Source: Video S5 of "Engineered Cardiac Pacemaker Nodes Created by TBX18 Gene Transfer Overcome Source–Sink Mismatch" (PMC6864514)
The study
The authors make 3D spheroids from neonatal rat ventricular myocytes carrying either TBX18 (to induce pacemaker-like cells) or GFP only (control). They pattern about 150 spheroids as an electrical "source" touching a monolayer of untransduced myocytes, the "sink", to model how a small pacemaker tissue relates to surrounding muscle.

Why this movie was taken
It is optical mapping of a whole coculture loaded with the calcium dye Rhod-2 AM. If it is Video S5, it shows control GFP spheroids enclosed by the monolayer (design i); the group, design and position of the source cannot be confirmed from the frames. There is a single panel. Colour appears to code dye signal, from blue (low) to red (high); this is inferred, as no colour key is shown. Mapping was acquired at 500 frames per second, but the movie's playback timing is not given. No clock or scale bar.

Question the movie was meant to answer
Where does spontaneous calcium activity start in the coculture, and how does it travel?

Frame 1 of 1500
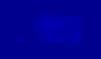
The coculture is a sheet of electrically coupled neonatal rat ventricular myocytes, the sink, in contact with about 150 myocyte spheroids, the source, probably the GFP controls enclosed by the sheet. In such myocytes, a cell that depolarizes spontaneously to threshold opens sodium and L-type calcium channels; the entering calcium triggers ryanodine receptors to empty the sarcoplasmic reticulum. Gap junctions pass current to neighbours, so the calcium rise follows the action potential from cell to cell, and SERCA and the sodium-calcium exchanger then clear it. Rhod-2 brightens as it binds this cytosolic calcium.

The experiment tests source-sink balance. A small pacemaker must supply enough current to depolarize itself and the resting muscle loading it, whose inward rectifier current holds it near a negative potential. TBX18 should favour automaticity; GFP spheroids should lack that reprogramming, although neonatal myocytes can beat on their own, so activity could start in either part.

The tissue's phase cannot yet be read. Rhod-2 signal is low everywhere and no wavefront is resolved, which would fit diastolic calcium, but the view is so faint and blocky that video encoding may be hiding a beat already in progress. The slightly higher central patches therefore cannot locate the spheroids, residual calcium or a pacemaker site.

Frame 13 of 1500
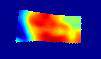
The coculture is conducting a calcium wave lengthwise: most of the tissue now has high Rhod-2 signal, while one short end is still low beyond a steep, slightly curved front. The faint signal in the preceding frames had already filled much of the tissue and was creeping toward that end, which supports travel in that direction. At the front, gap-junction current is probably bringing resting myocytes to threshold, and calcium release follows.

Behind the front, the opposite end has intermediate signal, lowest at one corner. Those cells may have fired earlier and begun clearing calcium through SERCA and sodium-calcium exchange, though weaker transients or uneven dye could look the same. A small rise at one corner of the quiet end could be separate activity or an edge effect.

The signal jumps over nearly the whole sheet at once, far faster than a wave could cross it, so the jump is video encoding catching up with a beat already under way. The starting site of this beat was not captured.

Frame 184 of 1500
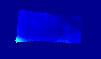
The coculture finishes its beat and relaxes. The wave crosses the last quiet cells, so that end reaches high Rhod-2 signal while the opposite end is already falling. The decline then follows the same direction, and the last-activated end clears last. This supports the earlier idea that the intermediate cells had fired first, although regional differences in transient size or decay could add to the gradient.

The decay takes far longer than the front's final advance. Calcium release is regenerative and abrupt, whereas SERCA and the sodium-calcium exchanger remove calcium gradually, and Rhod-2 binding may slow the apparent fall further. Nearly all the tissue is now close to diastolic calcium.

One corner of the last-activated end remains raised. It was raised before the front arrived and now fades without launching a wave, which makes a pacemaker there less likely; slow clearance, thicker tissue or a motion or edge effect could explain it. No new beat has begun.

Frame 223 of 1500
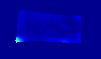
The coculture completes its relaxation and rests between beats. Rhod-2 signal across the middle and the last-activated end sinks gradually to near background, with no front crossing the tissue. SERCA is probably returning the last released calcium to the sarcoplasmic reticulum while the sodium-calcium exchanger exports the rest, so the cells regain the store and channel availability needed for another beat. Any slow diastolic depolarization toward threshold would be largely invisible here, because Rhod-2 reports calcium, not voltage.

The raised corner of the last-activated end flickers but barely declines while its neighbours clear. This weakens the earlier idea of slow clearance, and favours uneven dye, thicker tissue or a motion or edge effect; a sustained local calcium load remains possible.

At the first-activated end, the corners and one adjoining edge keep a weak signal as the interior dims. That end might start the next beat, but nothing spreads from it yet, so this is not evidence of a pacemaker.

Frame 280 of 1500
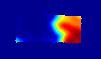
The coculture starts a new beat at one corner of the end that activated first last time. Rhod-2 signal there climbs faintly for about 20 frames, then jumps, and the calcium wave fans out as a curved front, takes in the whole short edge and runs lengthwise into resting muscle. Myocytes at or near this corner probably reach threshold first and, through gap junctions, drive their neighbours. This supports the earlier suspicion about that end, though a wave entering from unmapped tissue would look similar. Whether spheroids or sheet cells lead cannot be told.

The front takes in the short edge quickly, slows in a stretch just inside it, then speeds up unevenly, with one lobe leading and the tissue beside it lagging. Weaker coupling, lower excitability or a heavier local electrical load could slow conduction there. The starting corner stays below the peak signal of the neighbouring corner, perhaps from smaller transients or less dye.

The raised far corner launches nothing, further weakening it as a pacemaker candidate.

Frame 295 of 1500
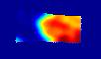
The coculture carries its beat farther toward resting muscle, and the uneven front heals into a single outward-bulging arc. The lagging stretch beside the leading lobe advances slightly faster than the lobe and narrows the gap, so the delay there was local and did not become block. A likely reason is geometry: resting myocytes in an indentation receive gap-junction current from active neighbours on several sides, while cells ahead of a bulging front must share it with more resting muscle. Entry into better-coupled or more excitable tissue could do the same. The front still trails along both long edges, perhaps because coupling or excitability is poorer there.

Behind it, the starting corner begins to dim first, while the neighbouring corner stays higher and is only starting to fade. SERCA and the sodium-calcium exchanger are probably now outpacing release there, in keeping with its early activation. The far raised corner remains uninvolved.

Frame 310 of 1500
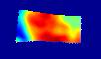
The coculture carries its beat to the far short end, and the front changes from a bulging arc to a nearly straight, slanted line. Myocytes along the starting corner's long edge catch up with the middle, so the earlier lag on that side was not a lasting conduction defect. The opposite long edge still trails, perhaps because of poorer coupling or the front's geometry. Rhod-2 signal now rises along much of the far end in a broad band. The last cells there have no resting muscle beyond them to load, which may help them reach threshold together, though slower or smaller transients could also broaden the rise.

The raised far corner brightens only as the front closes in and sends out no wave, so this is probably the beat's early rise added to its baseline.

Behind the front, the starting corner falls to intermediate signal and its neighbour follows. Calcium clearance is thus spreading in roughly the order of activation, while the middle remains near peak.

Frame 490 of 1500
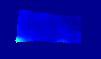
The coculture finishes its second beat and relaxes to near-diastolic calcium. The far short end reaches peak Rhod-2 signal while the starting end is already well into decline, so the wave crossed the whole mapped tissue without lasting block. Recovery again follows activation: the starting corner clears first, and the far end and the late-activated long edge clear later. The fall is steep at first, then tails off, as expected when SERCA and the sodium-calcium exchanger slow as cytosolic calcium drops, though dye unbinding and signal scaling also shape the curve.

The raised far corner rises to peak with its neighbours, then settles back near its earlier elevated level. Its myocytes therefore probably follow the beat on top of a steady offset, which argues against calcium accumulating from beat to beat.

A second beat with the same direction and recovery order suggests a repeatable leading region near the starting corner. No third wave has begun.

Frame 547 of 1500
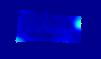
The coculture rests, then starts a third beat from the same short edge as the second but not from the same point. Through most of the interval its Rhod-2 signal only sinks toward diastolic level. Myocytes along the edge then brighten abruptly in a half-disc centred about a quarter of the way from the starting corner to its neighbour, and the corner itself follows; in the second beat the corner rose first and spread inward. The end that leads is repeatable, but the earliest point within it has shifted. Shifts between activation sites are known in some spontaneously beating neonatal rat myocyte monolayers (PMC4452796).

Cells at a free edge have fewer coupled neighbours drawing off their current, so a small early-firing group there could more easily reach threshold and capture the sheet. A wave entering from tissue just outside the map at a slightly different place would also move the earliest point, and spheroids cannot be told from sheet cells. The spacing from the second beat, about 300 frames, seems close to that between the first two, suggesting a fairly regular rhythm so far.

The raised far corner dims slightly and again launches nothing.

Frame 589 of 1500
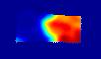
The coculture carries its third beat into resting muscle, and the calcium wave again becomes uneven after leaving the short edge. The half-disc widens across that edge, then one off-centre lobe pulls ahead while myocytes toward both long edges trail. A similar shape in the second beat suggests a fixed feature of the tissue, such as coupling, excitability or electrical load, rather than chance variation between beats. The front starts slowly, then speeds up, most clearly in the lobe. Because it already spans the sheet during the slow stretch, a small curved front starved of current cannot fully explain the delay; poorer coupling or heavier load near this end is a plausible guess.

Tissue near the starting corner again peaks below its neighbour and begins to dim slightly, so this difference also repeats, fitting smaller transients or less dye. The raised far corner stays faint and separate from the wave.

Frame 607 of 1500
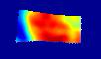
The coculture carries its third beat almost to the far short end and repeats the front change seen in the second: the lobed arc becomes a slanted line. The lobe keeps a fairly steady pace, while the calcium wave speeds up along the starting corner's long edge, draws level and then leads. Current converging on an indentation, as suggested earlier, could explain catching up but not overtaking. Myocytes there are probably better coupled, more excitable or aligned more favourably for conduction, though a faster local calcium rise would look similar. The opposite long edge narrows its gap but still arrives last. Two beats with the same pattern point to stable regional differences in the tissue.

Behind the front, the starting corner falls to intermediate Rhod-2 signal and the decline spreads diagonally inward, while tissue near the neighbouring corner begins to fade. Calcium clearance thus again broadly follows activation. The raised far corner still launches nothing.

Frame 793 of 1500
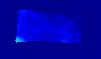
The coculture completes its third beat and relaxes to near-diastolic calcium. The far short end reaches peak Rhod-2 signal while the starting end is well into decline, so the wave again crosses the mapped tissue without lasting block. The signal drops steeply at first, then trails off, and the starting corner leads recovery while the far end and late-activated long edge lag. SERCA and the sodium-calcium exchanger probably set this sequence, each region beginning to clear calcium when its own release ends.

One exception is a small patch between the middle and the neighbouring corner, which stays slightly above its surroundings late in the decay and then fades. Its myocytes may clear calcium more slowly, but thicker tissue, uneven dye or motion would look similar, and it cannot be identified as spheroids.

The raised far corner peaks with the beat, then settles back toward its offset without launching a wave. No fourth beat has begun; at the earlier spacing, one should be nearly due.

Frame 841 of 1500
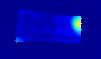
The coculture finishes its rest and starts a fourth beat from the same short edge, slightly inward from the starting corner. Rhod-2 signal there stays low until a tiny spot appears at the edge, then rapidly becomes a half-disc, strongest at the edge and fading inward. The neighbouring corner is still quiet. The spacing from the third beat is close to the previous one, so a single, regularly firing source is more likely than scattered spontaneous firing. No slow calcium ramp precedes the spot, but depolarization or small local releases could escape this mapping. The half-disc still fits either edge myocytes firing first or a wave entering from just outside the map, and does not identify spheroids.

The last-activated end keeps sinking toward diastolic calcium. Its raised corner dims noticeably too, so my earlier steady-offset reading was too simple: slow calcium clearance probably contributes, although dye or edge effects may remain. It again launches no wave.

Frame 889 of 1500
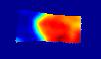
The coculture spreads its fourth beat through more than half of the sheet and repeats the earlier conduction pattern. The half-disc quickly takes in the whole short edge, and the calcium wave becomes a nearly straight front that slows to about half the speed it later reaches in mid-sheet, before the off-centre lobe pulls ahead. A delay in the same stretch in consecutive beats, with so little front curvature, supports a fixed band of weaker coupling, lower excitability or heavier electrical load. Thicker, spheroid-laden tissue is one possible cause, but cannot be identified here. The indentation beside the lobe again smooths out.

Behind the front, Rhod-2 signal falls furthest on the short edge where the half-disc was centred, slightly inward from the corner. Those myocytes rose first and are probably clearing calcium first, which strengthens the case for an early site there. The neighbouring corner fades later, while a small patch further along its long edge stays highest, perhaps from larger transients, more dye or thicker tissue.

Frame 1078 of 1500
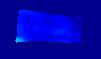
The coculture completes its fourth beat and relaxes toward diastolic calcium. The far short end reaches peak Rhod-2 signal while the starting end is already well into decline, so the wave again crosses without lasting block. Myocytes along the middle dim before those beside both long edges, giving recovery a bulge like that of the activation front. Arrival time therefore probably sets much of when each region starts to clear calcium. The decay is again steep, then shallow, as SERCA and the sodium-calcium exchanger face less calcium.

The raised far corner peaks about level with its neighbours but then stays clearly above them throughout the fall. This favours slow clearance there over a simple added offset, although the signal scale may be saturated at peak. It ends near its earlier resting level and launches no wave.

The small patch between the middle and the neighbouring corner again lingers, and more strongly than before: at a similar delay after the start, its residual signal is nearly half as high again as in the third beat, although its peak hardly changed. A fixed difference in thickness or dye would not grow like this. Late calcium clearance is probably slowing there, unless the signal baseline is drifting.

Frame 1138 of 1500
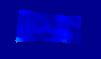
The coculture finishes clearing its fourth calcium transient and rests, with no fifth wave yet. Rhod-2 signal sinks slowly across the sheet, and the middle becomes darker than the tissue nearer the starting end. SERCA and the sodium-calcium exchanger are probably removing the last excess calcium, slowly because little is left to drive them.

The lingering patch toward the neighbouring corner fades into a broader, weakly raised zone set back from the starting short edge. Because this zone fired early yet stays above the later-activated middle, arrival time cannot explain its residual signal; slower clearance, thicker tissue or more dye could. Compression makes its borders unreliable.

The raised far corner flickers around one level without launching a wave, so this interval does not help to tell slow clearance from a steady offset. The starting corner stays faint, with no spreading half-disc. At the earlier spacing, the next beat is due about now, so its absence does not yet show that the rhythm has slowed.

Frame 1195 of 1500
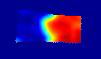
The coculture fires its fifth beat slightly late: about 313 frames separate it from the fourth, against 291 to 299 for the two before, so the leading cells have begun to slow a little. Rhod-2 signal again begins as a tiny spot on the starting short edge, inward from the corner, and becomes a half-disc before taking in the whole edge. Such repeatability favours one dominant source, at the edge or just outside the map, driving the sheet.

The calcium wave then straightens and slows before the off-centre lobe accelerates. The slow stretch roughly overlaps the zone that stayed weakly raised in diastole. Thicker tissue could link the two, by adding dye signal and electrical load; poorly recovered, less excitable myocytes are another possibility. Neither identifies spheroids. The indentation toward the neighbouring corner again outpaces the lobe, while the starting corner's long edge still trails.

The starting corner now rises much closer to its neighbour's peak than in the earlier beats. Longer rest may have let its calcium stores and release channels recover further, so uneven dye alone no longer explains its earlier deficit. Signal is already dimming where the spot arose, so the earliest cells again begin clearing calcium first. The raised far corner stays uninvolved.

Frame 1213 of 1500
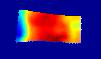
The coculture carries its fifth beat almost to the far short end while the first-activated tissue starts to relax. Both lagging long edges advance faster than the lobe, so the bulging front straightens for at least the third beat. The last low-signal pocket now lies just inside the far end, toward the raised corner, with signal ahead of it along both edges. The earlier claim that the opposite long edge fires last may therefore be too simple, although the corner's raised baseline could make its edge look early.

Rhod-2 signal falls furthest around the starting spot, then less in the flanking corners, so clearance again follows activation. The patch along the neighbouring corner's long edge stays highest, supporting a fixed local difference in calcium release, dye or thickness.

Each transient outlasts most of the crossing, leaving nearly the whole sheet loaded with calcium at once. If refractoriness is similarly prolonged, the wave could not easily turn back and re-enter.

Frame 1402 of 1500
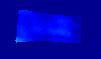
The coculture completes its fifth beat and relaxes toward diastolic calcium, but not quite as far as before. The last quiet pocket fills and the whole far end peaks while the starting end is already well into decline. No wave turns back from there, as expected if the tissue behind is still refractory. Rhod-2 signal then falls steeply across the sheet and slows to a tail as SERCA and the sodium-calcium exchanger run down the available calcium.

Early recovery follows activation, with the middle again ahead of both long edges. That order breaks down late: the zone set back from the starting short edge remains faintly raised while the later-activated middle dims to its level or below. At the same delay after the start, residual signal over most of the interior is higher than in earlier beats, most of all in this zone, while the starting short edge clears almost as completely as ever. Late clearance is therefore probably slowing in the interior, although a slow rise in the dye baseline could contribute. In rat ventricular myocytes, impaired sarcoplasmic reticulum function raises diastolic calcium but lowers the systolic peak (PMC5556151); peaks do not fall here, so simple store failure fits poorly.

The raised far corner again lags its neighbours without launching a wave and returns to a similar low level, so it does not share this rise. No sixth beat has begun, and at the earlier spacing none is due yet.

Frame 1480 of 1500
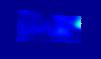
The coculture finishes its fifth diastole and starts a sixth beat from the same short edge, again slightly inward from the starting corner. Rhod-2 signal sinks slowly across the sheet, then rises abruptly there as a half-disc while the neighbouring corner stays quiet. This is the longest pause so far, about 329 frames against 313 before it and just under 300 earlier, so the rhythm is slowing even though the starting site holds. A single source, at the edge or just outside the map, probably still drives the sheet, and its cells may be taking longer to depolarize to threshold; Rhod-2 cannot show this. Nearby tissue is among the dimmest just beforehand, with no clear calcium ramp; any pacemaker depolarization may be electrical or too small or local to resolve.

The zone set back from this edge stays faintly raised through diastole, and ends higher than in any earlier pause despite the longer rest. That favours slowing clearance or a drifting baseline over late activation, fixed thickness or dye.

The raised far corner persists, then drops suddenly almost to its neighbours' level as the beat begins. Such an abrupt fall is unlike calcium removal and probably reflects a video-encoding refresh, so my earlier argument for slow clearance there is weaker.

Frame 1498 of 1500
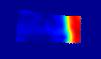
The coculture spreads its sixth beat across the whole starting short edge, and the calcium wave then slows in the same stretch as before. The half-disc reaches the starting corner first and the neighbouring corner later, giving a slanted front. That front straightens as the neighbouring corner's side catches up while the leading side slows to less than half the speed seen in mid-sheet in earlier beats. Such a broad front should supply ample gap-junction current, so weaker coupling, lower excitability or heavier load remains the likelier cause. The off-centre lobe has not yet broken away, and most of the sheet is still resting.

The faintly raised zone ahead of the front loses a bright fleck within a few frames, probably through video encoding, but the zone as a whole stays above the middle until the front reaches it. Its raised diastolic signal is therefore not just a flicker, so slow clearance or a raised dye baseline remains possible.

Repeated starts near one site support a dominant source at this edge or just outside the map, but whether it is spheroid or sheet remains unresolved.

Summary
The coculture behaves as one electrically coupled tissue. A leading region fires, gap junctions probably pass current to resting myocytes, and calcium release follows as a wave that SERCA and the sodium-calcium exchanger then clear. The first beat is already under way when the map becomes readable at frame 13, so its start is missed. Four complete beats follow, starting near frames 246, 547, 838 and 1150. A sixth starts near 1480 and is still crossing at the end. Beats are at first just under 300 frames apart, then 313 and 329, so the rhythm slows late. Unknown playback timing prevents a firm rate; if every frame is one mapped at 500 per second, intervals are about 0.6 to 0.66 seconds.

Each full wave leaves the same short edge, slows nearby, speeds up as a lobed front, straightens and reaches the far end without lasting block (frames 295, 607) in about 66 frames. Early recovery broadly follows activation. The interior relaxes a little less completely after each beat, while the starting edge clears fully. Compression makes the borders of faint diastolic patterns unreliable. One raised far corner never launches a wave.

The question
The movie answers this partly. Travel is clear: calcium waves run lengthwise from one short edge to the other (frames 280–310, 547–607, 841–889, 1195–1213), and the sixth begins the same way (1480–1498). The second beat starts at one corner of that edge (frames 235–247); the third to sixth start about a quarter of the way along it (547, 841, 1150, 1480). The leading end is stable, but the earliest point shifted once.

The true origin is less certain, because a wave entering from just outside the map would look similar. Spheroids cannot be distinguished from sheet cells. If the design is an enclosed source, an edge start might favour firing in the sheet, and neonatal rat myocyte monolayers alone can beat spontaneously and shift activation site (PMC4452796). Source position is unconfirmed, so the movie cannot show whether spheroids paced the sheet, and it has no TBX18 comparison.

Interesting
1. The front slows to about half its mid-sheet speed in a band near the starting edge, then accelerates, in every beat whose start is seen (frames 259–280, 850–889, 1195, 1498). This could mean weak coupling, low excitability or heavy electrical load. I am fairly confident in the delay, but not its cause. Pacing from the opposite end, then staining connexin43 and sodium channels and measuring thickness, would test this.

2. The starting corner's long edge first lags, then reaches the far end slightly before the central lobe in all four complete beats (frames 295–310, 589–607), suggesting stable regional conduction differences, perhaps from cell alignment. The lead is only one or two frames, so confidence is moderate. Voltage mapping with pacing from several sites, followed by imaging fibre direction, would test it.

3. Recovery changes across the movie. Residual signal late in each beat rises through the interior, most in the zone near the slow band, without any fall in peaks, and the starting corner's low peak comes closer to its neighbour's as the pauses lengthen. Slower late clearance and fuller recovery of release could explain these; drift in the dye baseline is the main alternative. Confidence is moderate in the trend and low in its cause. Ratiometric calcium imaging, caffeine release of stores and pacing at a fixed rate would separate these.

